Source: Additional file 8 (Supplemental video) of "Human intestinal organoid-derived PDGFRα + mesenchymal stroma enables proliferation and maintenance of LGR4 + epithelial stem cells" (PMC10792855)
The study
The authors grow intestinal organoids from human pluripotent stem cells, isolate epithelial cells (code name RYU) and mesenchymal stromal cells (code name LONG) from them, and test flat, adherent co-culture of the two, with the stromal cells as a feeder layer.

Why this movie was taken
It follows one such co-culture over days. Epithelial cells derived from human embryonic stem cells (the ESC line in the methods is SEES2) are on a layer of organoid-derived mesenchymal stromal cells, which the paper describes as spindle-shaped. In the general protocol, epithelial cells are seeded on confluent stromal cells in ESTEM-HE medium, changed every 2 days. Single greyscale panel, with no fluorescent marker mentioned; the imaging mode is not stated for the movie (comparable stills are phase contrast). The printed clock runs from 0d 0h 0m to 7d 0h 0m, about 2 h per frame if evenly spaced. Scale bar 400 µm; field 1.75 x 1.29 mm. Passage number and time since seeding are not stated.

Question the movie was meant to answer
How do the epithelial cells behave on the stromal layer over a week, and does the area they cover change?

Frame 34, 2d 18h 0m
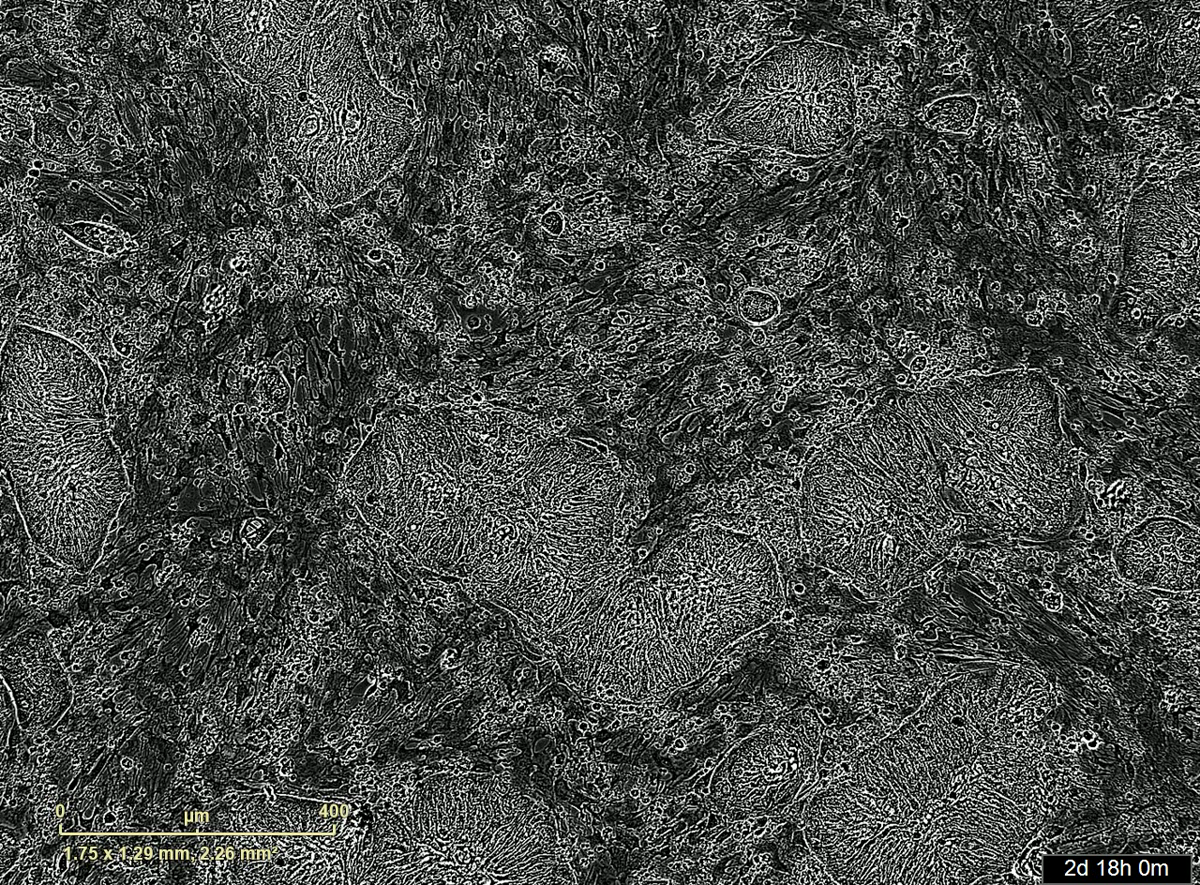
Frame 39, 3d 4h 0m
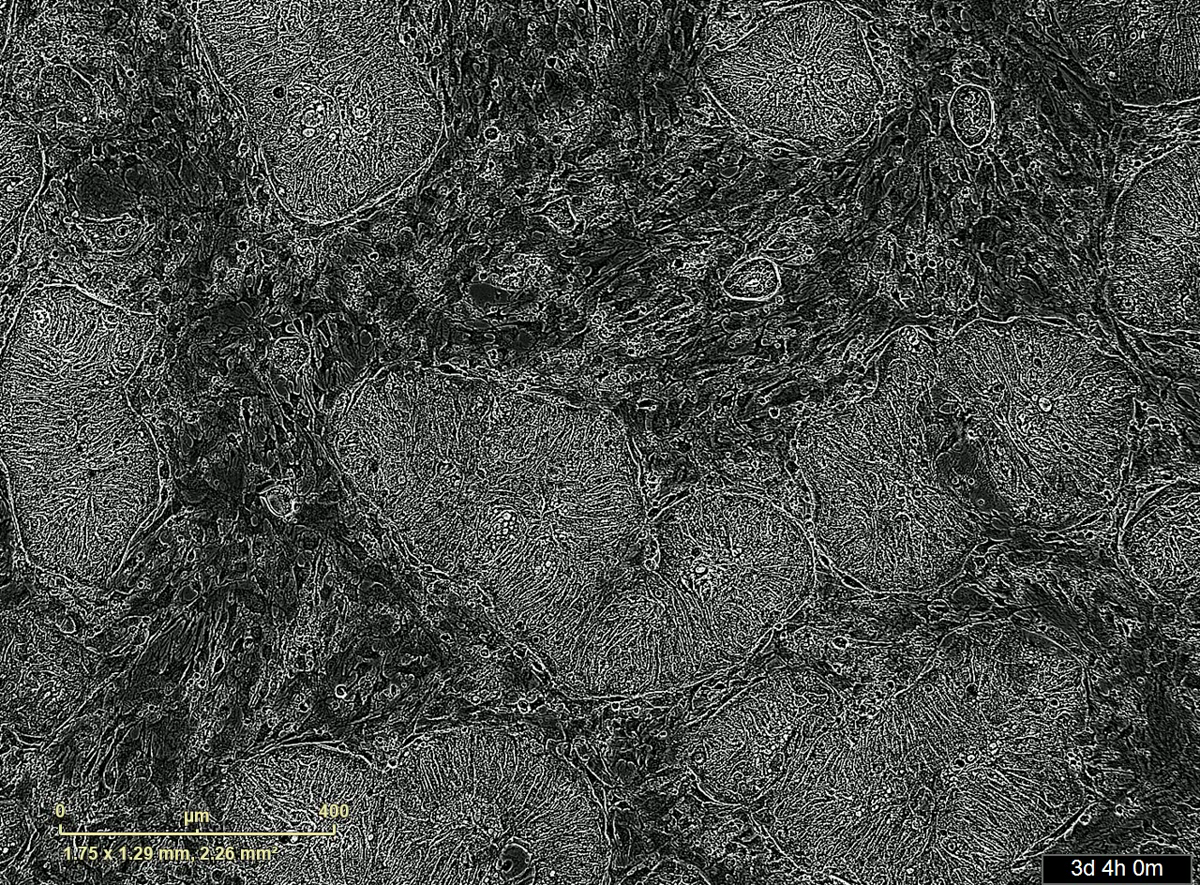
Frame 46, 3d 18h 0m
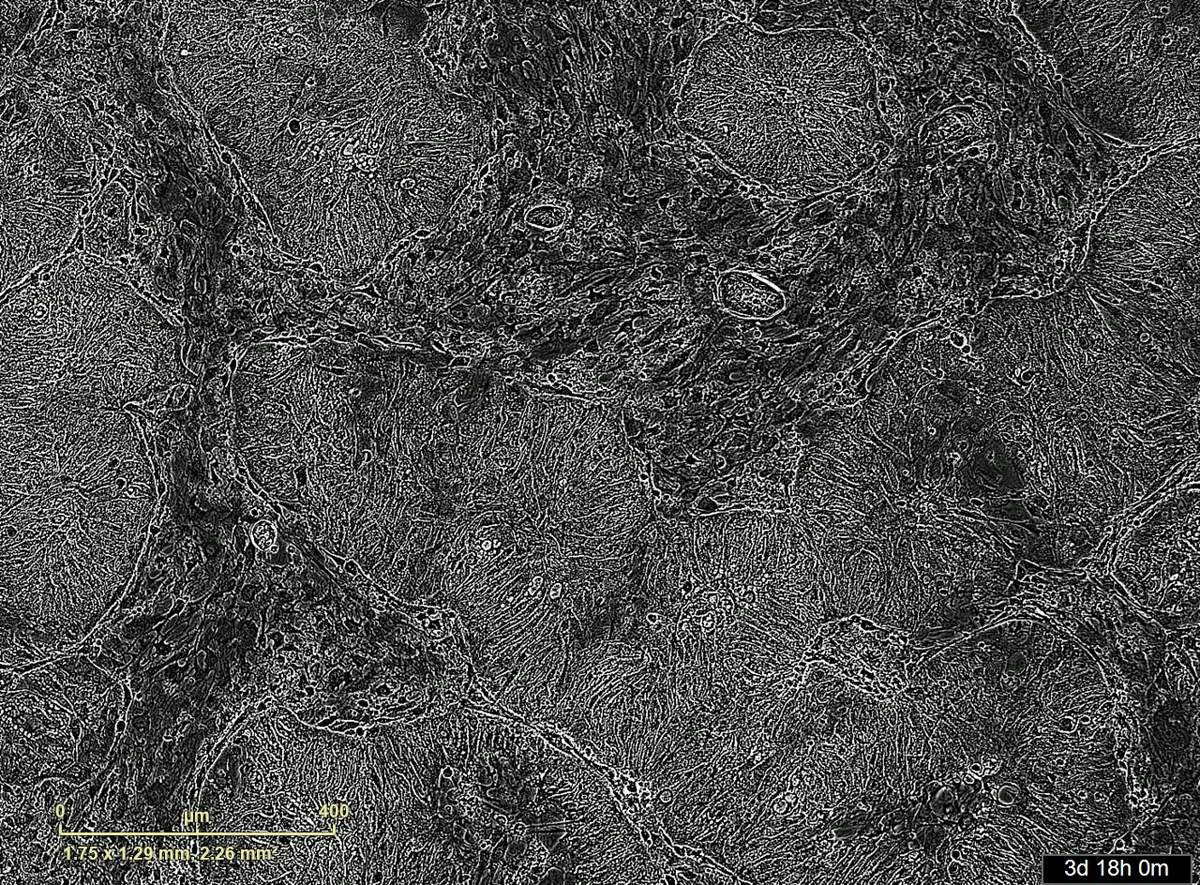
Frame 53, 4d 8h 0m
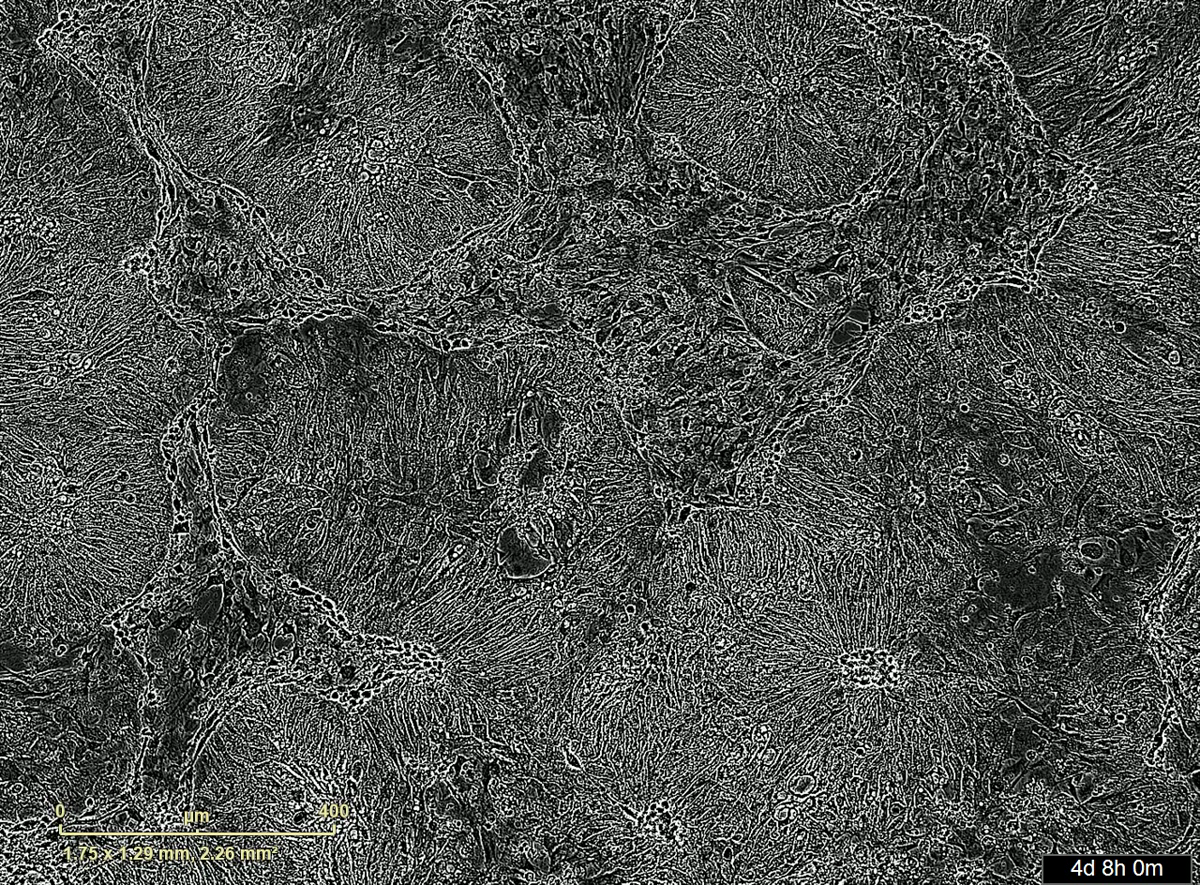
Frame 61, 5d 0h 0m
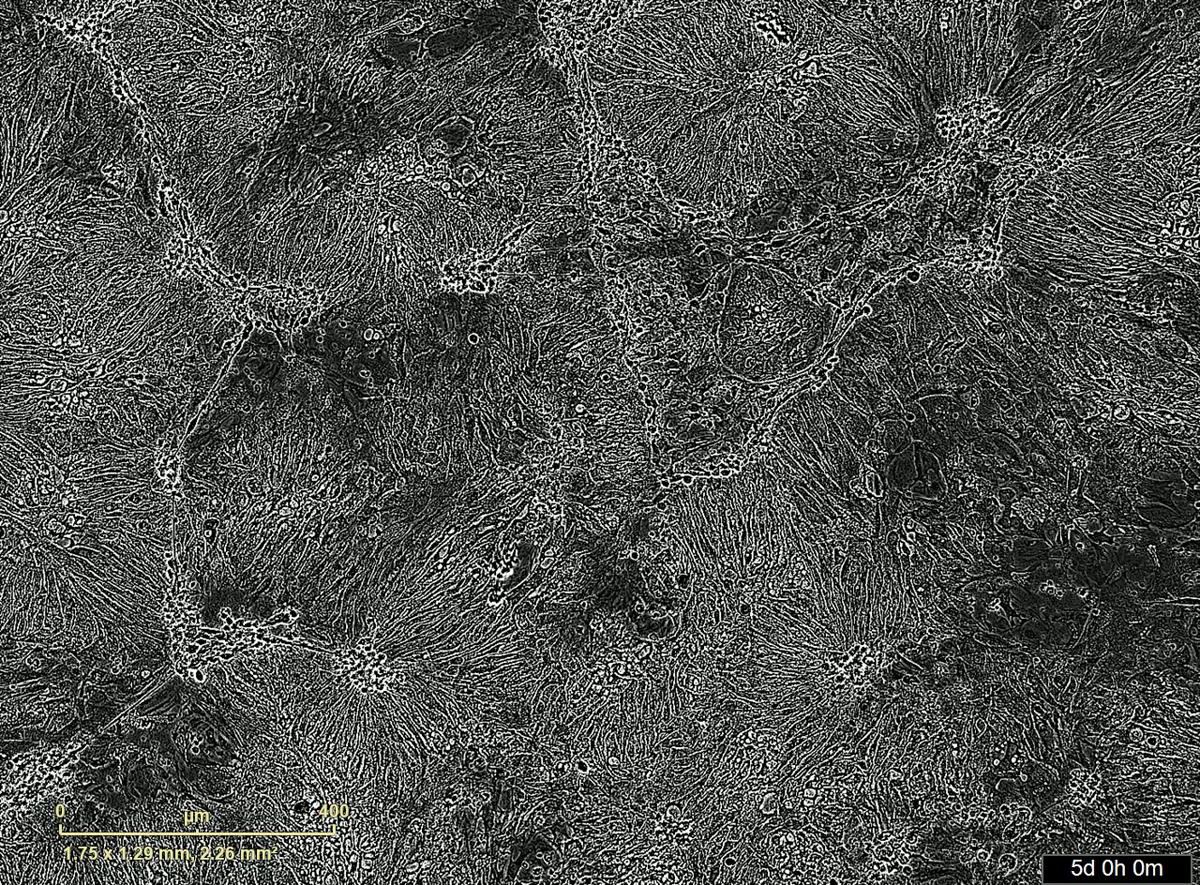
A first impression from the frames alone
Radial cell alignment switches its centres: first the middle of each epithelial island, later the stromal remnants between islands. Seen: from about frame 27 to 41 the radial texture fans out from the interiors of individual epithelial lobes. After frame 49 the strongest radial patterns converge on compact clusters left where stroma was trapped between sheets, so the former margins become centres. At the lower-right cluster the pattern is strong at frame 53 and persists while the cluster shrinks from a dense body (53) to a small spot (65-68), with traces at 77-79. Established: asters in aligned cell layers are often unstable without an anchor or sustained inward pull. Inference: each closing stromal pocket becomes a contractile hub that reorganises epithelium over more than 100 µm, and the pattern can outlast most of the hub. The radial lines could instead be underlying stromal fibres or matrix pulled toward the knot.

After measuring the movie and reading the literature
Some trapped stromal knots gain starbursts around them
In one week-long movie of human gut epithelium closing over its supporting stromal cells, four of eight shrinking stromal knots came to sit at the centre of a starburst texture, three of them clearly, but this did not replace the starburst at the middle of one epithelial island.

What could not be tested comes first. One grey movie cannot say which cell layer carries the lines, whether the stroma pulls, or whether matrix is involved. There is no replicate.

Islands of gut epithelium grow, meet, and trap stroma, which shrinks to compact knots. Of eight knots I listed, four have a radial surround above chance: three clearly and one narrowly. Four do not. The three clear ones were also those that caught the eye; their peak scores are 0.60-0.73 against a random-site limit of 0.40-0.51. Their tracks begin at stroma, not at island centres. So the first reader saw something real, but not a property of every pocket.

The pattern is usually a partial fan. A full turn of orientation at both radii tested was found in only 3 of 30 hub-frames, though it occurs at under 1% of random sites. The best complete starburst is at the centre of the top-right island, in 4 of 10 frames. That centre sharpens together with the knots. One of four island centres, the right lobe, does fade as the knots rise. A general switch of centres is therefore not supported. The lower-right starburst falls to chance level by frames 75-79.

Why might knots become centres? In 8 of 9 island outlines the texture 36-58 um inside the edge points across the edge; in 9 of 9 the stroma outside runs along it. Around all three analysed hubs this order was present while the pocket was still large. Shrinking such a pocket would leave a fan with no special pull. That is inference. It does not explain why four other knots lack one. The ordered zone widened during closure at two hubs, briefly at one of them, and not at the third.

Texture motion next to the hubs was inward during closure in 3 of 3, but the ring includes the moving edge, the next ring is mostly within chance, and farther flow at the lower-right hub is outward. Contraction is possible, not shown. An E-cadherin still and a phase image of elongated epithelium favour epithelial lines; a vimentin still allows stromal ones.

In the passages, figures and supplements I checked, the paper uses the movie only to show growth. The nearest known result I opened is radial order around closing gaps in bacterial colonies (PMC8963879). What remains new is its appearance between two human tissues. Labelled layers, with and without myosin inhibition during closure, would decide the cause.

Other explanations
Causes of the three clear hubs; rival 3 is a separate question.
1. Contractile hub pulls the sheet (first reader). For: paper's stroma is alpha-SMA positive; texture 44-117 um away moved inward during closure in 3 of 3 (-2.2±0.7, -1.7±0.5, -1.9±0.6 px per 2 h). Against: order precedes compaction; hub 1 at f46-56 (-1.0) only equals the 5% limit; the null was made for f46-56 only; next ring is within null for hubs 2-3 and +0.4 then +0.1 for hub 1; hub 1 flow beyond about 190 um is outward; this ring includes the moving edge; flow ends after closure (hub 1 +1.3, hub 2 -0.15; hub 3 not measured after closure). No force test. About 20% as main cause.
2. Inward growth into a closing gap aligns the texture without contraction. For: bacterial precedent (PMC8963879); motion was outward around the top-right island centre (+0.9 to +1.7). Against: no clean inflow field at the hubs. About 20%; it overlaps with the best explanation and was not separated.
3. Lines are feeder cells or matrix below. For: Fig 4A vimentin strands spread around and beneath CDX2 cells. Against: sharp change at island edges (by eye), elongated ECAD borders in Fig 3C, elongated swirling epithelium in Fig 1J. About 30%; cannot be tested here.
4. Artefact or chance. Unlikely for hubs 1-3 (under 5%), likely enough for the weaker fourth knot.
5. Hub centres descend from island centres. Against: tracks (3 of 3). Under 5%.

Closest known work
PMC8963879 (passages read), nearest: growing bacterial colonies around a closing gap become radial and form +1 asters. Same: merging colonies, shrinking pocket, radial surround. Left as new: a human epithelial-stromal culture, where the pocket is a second tissue that leaves a knot, in 3-4 of 8 cases.
PMC8478414 (passages read): confined contractile fibroblasts align radially at the boundary only; reports none for epithelium on similar patterns. Differs: one cell type, fixed pattern.
PMC10618488 (passages read): fibroblasts align along a cancer-cell cluster and contract as a ring. Same: tangential stroma at an epithelial edge. Differs: stroma encloses epithelium; no asters on stromal pockets in what I read.
PMC10372565, PMC11925399, PMC13404738: abstracts only.

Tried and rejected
Strict switch: rejected as a general rule (fits 1 of 4 island centres). 'Each closing pocket': rejected (4 of 8 knots negative). Lasting +1 defect at hubs: rejected by winding. Late hub 1 traces: not above null at f75-79; ring profiles at f70-73 still show 0.3-0.6 at 36-65 um, but 0.1-0.2 or less at f79. Earlier claim that the top-right island centre outlasts hub 2: dropped, both are near null at f71. Earlier claim that widening is general: dropped (2 of 3, one transient). Motion analysis: no output in a check, crash in 26, coarse version in 32 (median match about 0.35), not used as proof. Track peaks along straight stromal strips were not counted as knots. Knots, pockets and sectors were chosen by hand.

